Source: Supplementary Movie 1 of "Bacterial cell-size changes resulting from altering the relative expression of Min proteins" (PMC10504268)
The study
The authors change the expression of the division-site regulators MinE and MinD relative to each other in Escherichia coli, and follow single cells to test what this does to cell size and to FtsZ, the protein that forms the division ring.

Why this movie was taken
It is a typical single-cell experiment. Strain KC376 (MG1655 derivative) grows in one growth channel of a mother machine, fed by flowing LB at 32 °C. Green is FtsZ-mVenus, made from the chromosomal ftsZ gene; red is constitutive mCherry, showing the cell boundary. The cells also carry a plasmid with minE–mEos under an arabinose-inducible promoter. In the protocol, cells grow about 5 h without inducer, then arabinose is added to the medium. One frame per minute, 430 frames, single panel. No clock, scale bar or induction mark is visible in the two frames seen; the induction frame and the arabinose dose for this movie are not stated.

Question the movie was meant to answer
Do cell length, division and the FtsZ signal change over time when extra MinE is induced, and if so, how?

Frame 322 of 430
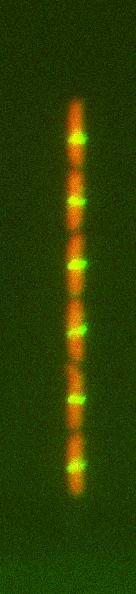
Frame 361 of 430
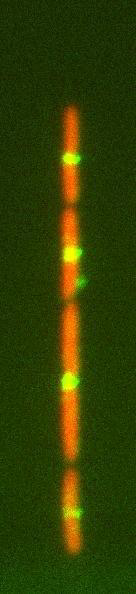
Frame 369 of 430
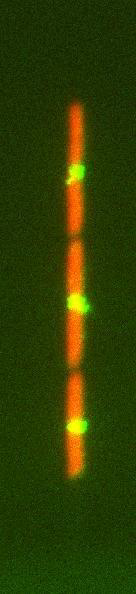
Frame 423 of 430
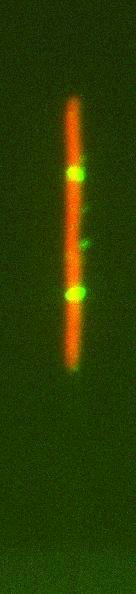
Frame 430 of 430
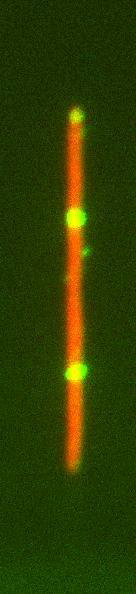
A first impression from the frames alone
A midcell FtsZ ring is replaced by two quarter-position rings without a visible separation. Seen: in 417 the fixed-end cell, nearly three frame-1 cells long, has one bright central ring. By 423 the ring is gone, with rings near one quarter and three quarters of the body. In 430 there is still no clear gap at the old site, although the boundary from the 397 division was plainly dark by 405. Inference: either septation completed but the sisters stay tightly pressed, or FtsZ left the site before closure and was recaptured at quarter sites. The second would mean that an assembled ring can be abandoned, not just slow.

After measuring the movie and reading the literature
Overlong bacteria drop a complete division ring
Near the end of this movie, three neighbouring overlong E. coli cells take apart the FtsZ division ring at their middle within a few frames, with no sign that the cell has been pinched in two, and new rings appear on either side, near the quarter points in the cell that is seen best.

Two limits come first. Whether the membrane closed was not tested by dye or bleaching, and neither Min nor DNA was imaged, so the cause is inferred.

The first reader's observation holds. In frame 417 the fixed-end cell has one bright FtsZ band at 0.50 of its length. In 418 that band is weaker and two new ones stand at 0.27 and 0.71; in 419 the old site is near cytoplasm level. The new bands keep their fractional positions to frame 430.

The reader offered closure or abandonment. Abandonment fits better. Red signal at the old site fell only 16-18% and did not deepen in 12 frames. The band did not narrow before loss, whereas in the previous division it narrowed from 17 to 8-9 px. Among tracked earlier divisions, 22 of 22 were at or below 0.73 of the flanking red nine frames after ring loss, against 0.87 here. Against this: depth at the moment of loss overlaps the shallowest controls, and the movie ends soon after. The small later rise is noise-level, so the pinch stalled; reopening is not shown.

Central ring loss occurred in 3 of 3 related cells late in this channel. The sister had no measurable pinch and still kept a weak central band in 421. The third cell lost its ring at 409-410, with bands nearer thirds than quarters. Only the first cell had a clear pinch.

A Min pattern change is my preferred cause, at 0.5. Standing Min waves occur at high MinE/MinD with wavelength near 8 µm, and a MinD node at midcell would threaten midcell placement (PMC12263437). The first two cells switched at 204-218 px, perhaps 11-13 µm. But that is longer than one wavelength, and a cell of about 188 px, close to the third cell's length, divided. Chromosome layout, divisome failure and late stress remain open.

The source paper says Min changes can remove a ring, but its panel shows fading and return at midcell; elsewhere it describes the stable ring as lasting to division. The nearest paper opened, PMC9233674, reports unstable, repositioning rings in E. coli filaments, yet says rings that start to constrict stay. Wehrens 2018 was not available to me and may be closer. What remains new is the replacement of a full midcell ring in MinE-induced cells, from a shallowly pinched site in one cell. Timings are in frames, because cells double in 16.4 frames, too fast for one frame per minute.

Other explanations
1. Septum closed and sisters stay pressed together. Against: red only 16-18% down, not deepening in 12 frames while the body grew from 215 to 358 px; band did not narrow; cell 2 had no dip; 22 of 22 controls were at or below 0.73 nine frames after ring loss. For: no direct membrane test, and the movie ends 12 frames later. Probability 0.07.
2. Chromosome layout (nucleoid occlusion) moves rings to gaps between nucleoids. Not tested, no DNA channel; fits the 0.35/0.63 positions of cell 3 at least as well. Probability 0.25 as main cause.
3. Divisome failure: late proteins short in overlong cells, so the ring is unstable. Fits the stalled pinch; does not by itself explain the prompt outer rings. Probability 0.15.
4. Light or flow stress late in a long recording. Three cells switch in different frames (410, 418, 420) and growth continues, doubling 16.1 frames; but all three fall within 11 frames near the end, so stress is not excluded. Probability 0.07.
5. Artefact (splice, focus, MinE-mEos bleed-through). Neighbours and growth are continuous, there is an intermediate frame, the bands last to the end and green cytoplasm did not rise after induction. Faint polar green at 410-430 could be MinE-mEos. Probability 0.03.

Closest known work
Nearest opened: PMC9233674. FtsZ rings reposition and disassemble without division in infection-derived E. coli filaments and in elongated damX mutants. Same: assembled rings abandoned in long cells. Differs: irregular spacing, other trigger, and it says a ring that has started to constrict remains until a late stage. It cites Wehrens 2018 (Curr Biol), also on ring dynamics in filaments, which my search did not find and I did not read; it may already show ring switching with length.
PMC12263437 (opened in passages): standing Min waves in long cells, high MinE/MinD, wavelength about 8 µm; a possible mechanism, but no ring switch in the passages read.
PMC7078482 (abstract only): Min-dependent disassembly of polar FtsZ rings in Bacillus subtilis.
PMC10504268 (source): ring removed and re-formed at midcell.
Left as new: loss of a full midcell ring with prompt outer rings in MinE-induced cells, once (1 of 3) from a shallowly pinched site.

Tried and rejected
Pinch depth at ring loss alone: overlaps controls at 0.79-0.81. Reopening of the pinch: the rise is 1-2 SD and a control rose as much, so I say stalled. A sharp switch length: a roughly 188 px cell divided. FtsZ conservation across the swap: bright rings saturate. Automatic cell cutting before induction: gives false lengths to 351 px, and rows above 220 px in frames 400-411 are merged cells, so not used. Static side spots near 145 px and polar green were not counted as rings.

